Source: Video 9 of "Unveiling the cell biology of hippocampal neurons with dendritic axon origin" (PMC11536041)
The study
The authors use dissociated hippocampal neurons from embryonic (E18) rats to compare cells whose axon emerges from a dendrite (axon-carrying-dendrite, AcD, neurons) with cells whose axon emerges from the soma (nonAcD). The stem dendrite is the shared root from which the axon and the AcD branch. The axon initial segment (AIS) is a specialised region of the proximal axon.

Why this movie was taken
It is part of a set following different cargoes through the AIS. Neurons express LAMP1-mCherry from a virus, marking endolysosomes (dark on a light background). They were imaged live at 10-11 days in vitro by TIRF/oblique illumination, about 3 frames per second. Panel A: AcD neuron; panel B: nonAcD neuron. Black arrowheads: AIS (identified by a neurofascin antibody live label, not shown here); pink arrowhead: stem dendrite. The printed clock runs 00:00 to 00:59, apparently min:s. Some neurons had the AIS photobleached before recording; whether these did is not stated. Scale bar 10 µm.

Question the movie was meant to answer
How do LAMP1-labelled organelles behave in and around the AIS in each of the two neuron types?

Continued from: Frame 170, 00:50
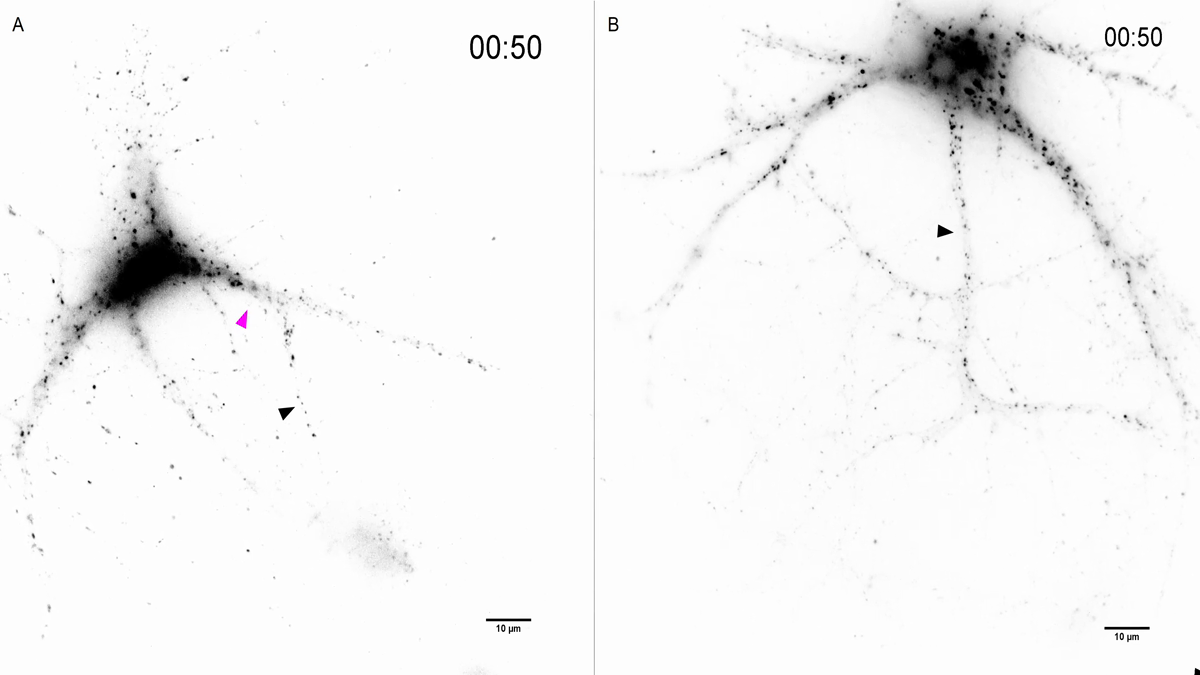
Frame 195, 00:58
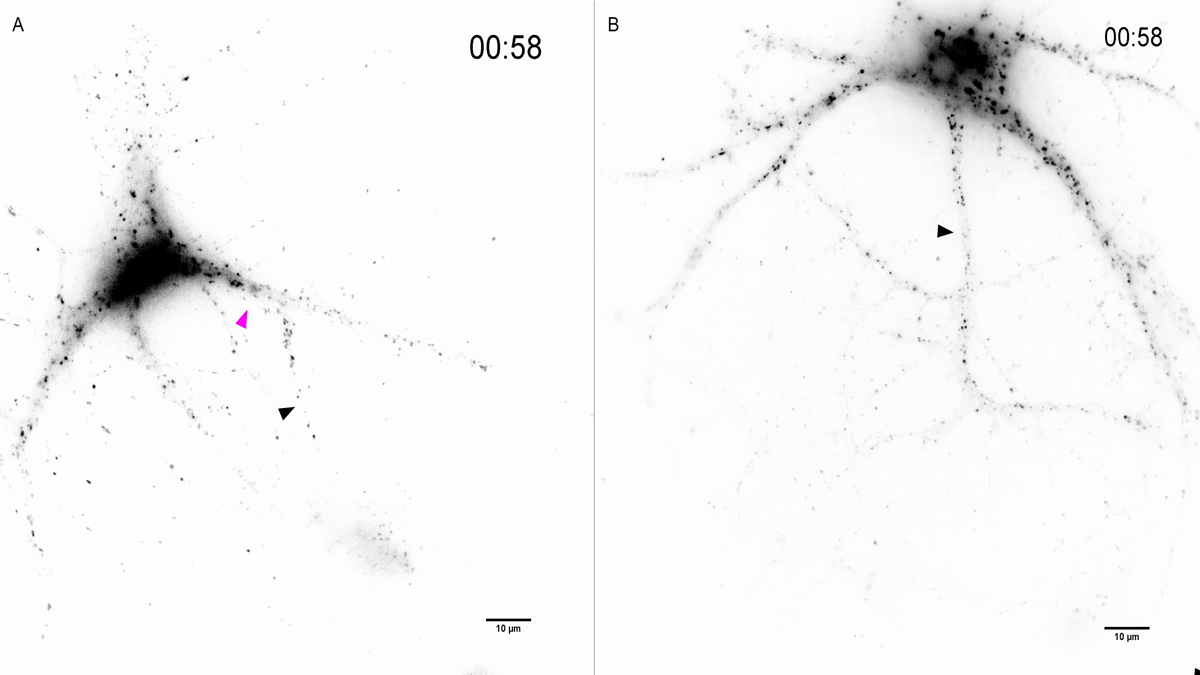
Endolysosomes are still returning through the AcD AIS. The inward carrier that had paused at the arrowhead moves on, covers about 9 µm and reaches the outer edge of the held group. The second follows it past the arrowhead and is now about 4 µm on the soma side. Both average around 1 µm/s or less including slow stretches, as expected of dynein-driven runs broken by pauses. The parked organelles past the arrowhead hold to within a few tenths of a micrometre while this traffic goes by, so they do not block the axon. The held group rearranges, and another organelle appears to enter it from the branch-point side.

In the nonAcD neuron, the carrier from the axon's base goes on to about 21 µm beyond the arrowhead. A fainter group follows it outward past the arrowhead at about 1 µm/s. The dark organelle coming from the distal branch runs the other way and meets the outward carrier along the axon.

Over this minute both AISs let LAMP1 organelles through. Pauses occur inside and outside them, and one cell of each type cannot show whether the AcD origin changes the rate.

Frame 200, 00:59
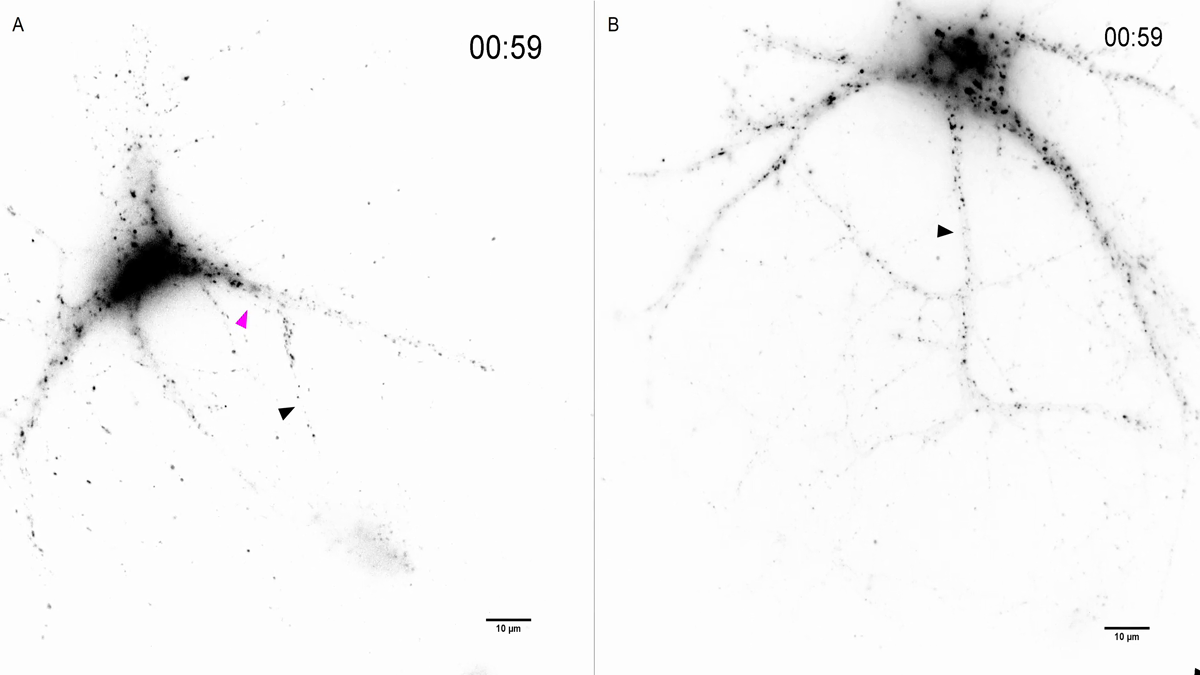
Endolysosome transport continues to the last view in both axons. In the AcD axon, the fine punctum on the soma side of the AIS arrowhead is the second inward carrier. It advances another 0.9 µm toward the held group in this second and a half, about 0.6 µm/s, while the parked organelles on either side of the arrowhead do not move. The group near the branch point loosens slightly along the axon as small organelles shift within it, and its darkest member stays put.

In the nonAcD neuron, the large carrier that came from the axon's base moves about 2 µm farther out, at 1.4 µm/s, and the dark organelle from the distal branch moves about 1.5 µm toward the soma. They have passed each other along the axon, so both motor systems are active on LAMP1 organelles in the same stretch at the same time. Large organelles still line the base.

The recording therefore ends with a parked majority and a mobile minority in each axon. Whether the two cell types differ in how much they let through needs counts from many neurons.

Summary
Neurons distribute endolysosomes with opposing motors: from other work, kinesins carry them outward and dynein brings them back. During this minute most larger organelles stayed parked in both neurons while a mobile minority ran past the AIS arrowheads. In the AcD neuron, organelles crowded the stem dendrite, and a held group near the axon's branch point persisted from 00:00 to 00:59. At least five carriers passed the arrowhead toward the soma at roughly 0.6-1.2 µm/s; the clearest ran 13-16 µm and ended at the held group by 00:14, 00:43 and 00:58. One clear carrier went outward: it emerged beside the group at about 00:20, passed the arrowhead at about 00:31 and reached about 14 µm beyond it by 00:50. In the nonAcD neuron, at least five carriers passed the arrowhead outward, often at 1-2 µm/s. One left the axon's base at about 00:23 and was about 23 µm beyond the arrowhead at 00:59. A large organelle drifted slowly inward past it. The nonAcD recording has a few brief skips, so its speeds are approximate. Parked organelles were passed repeatedly without blocking the axon.

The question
The movie answers this qualitatively. LAMP1 organelles occupy the AIS region, pause there and move through it in both neurons. In the AcD axon, carriers cross inward (00:01-00:14, 00:26-00:43, 00:44-00:58) and outward (00:20-00:50), and an inward and an outward carrier appear to pass each other at the arrowhead at about 00:31. In the nonAcD axon, one carrier is traceable from base to distal axon (00:23-00:59). AIS limits are not shown, but these runs cover 13-47 µm across the arrowhead. This agrees with a preprint in which the mature AIS restricts KIF1A-driven cathepsin D-positive lysosomes but lets less degradative LAMP1 organelles enter (PMC13734103); degradative activity is not reported here. With one cell of each type, a difference in AIS passage is not established.

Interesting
1. The AcD axon holds a group of endolysosomes between its branch point and the arrowhead that both releases and receives carriers. They may wait for motors, be tethered, or be remodelled: from other work, ER contacts promote lysosome fission just before the axon (PMC8302662), and one pale carrier emerged where a dark organelle had stopped. A simple clash of microtubule directions is less likely, because in this study's companion EB3 movie of another AcD neuron most stem-dendrite comets run outward. Neurofascin overlays with ER and actin markers, plus ER-tubule or actin disruption, could separate these.

2. Most traceable arrowhead passages were inward in the AcD axon and outward in the nonAcD axon. This could reflect axon origin, but the two cells may simply differ in expression, health or moment. Confidence in the directions is high, in a cell-type effect low. Kymographs from many neurons, with dynein inhibition or Arl8 depletion, would test it.

3. In the nonAcD neuron, an endolysosome travels from a distal branch round the bend and up the main axon, about 38 µm in 51 s (00:08-00:59), while another drifts about 11 µm inward. Branch points therefore pass returning organelles as well as hold some. Slow and fast returns may be organelles of different maturity. Acidity or cathepsin sensors on single tracked organelles would show whether speed goes with degradative state.

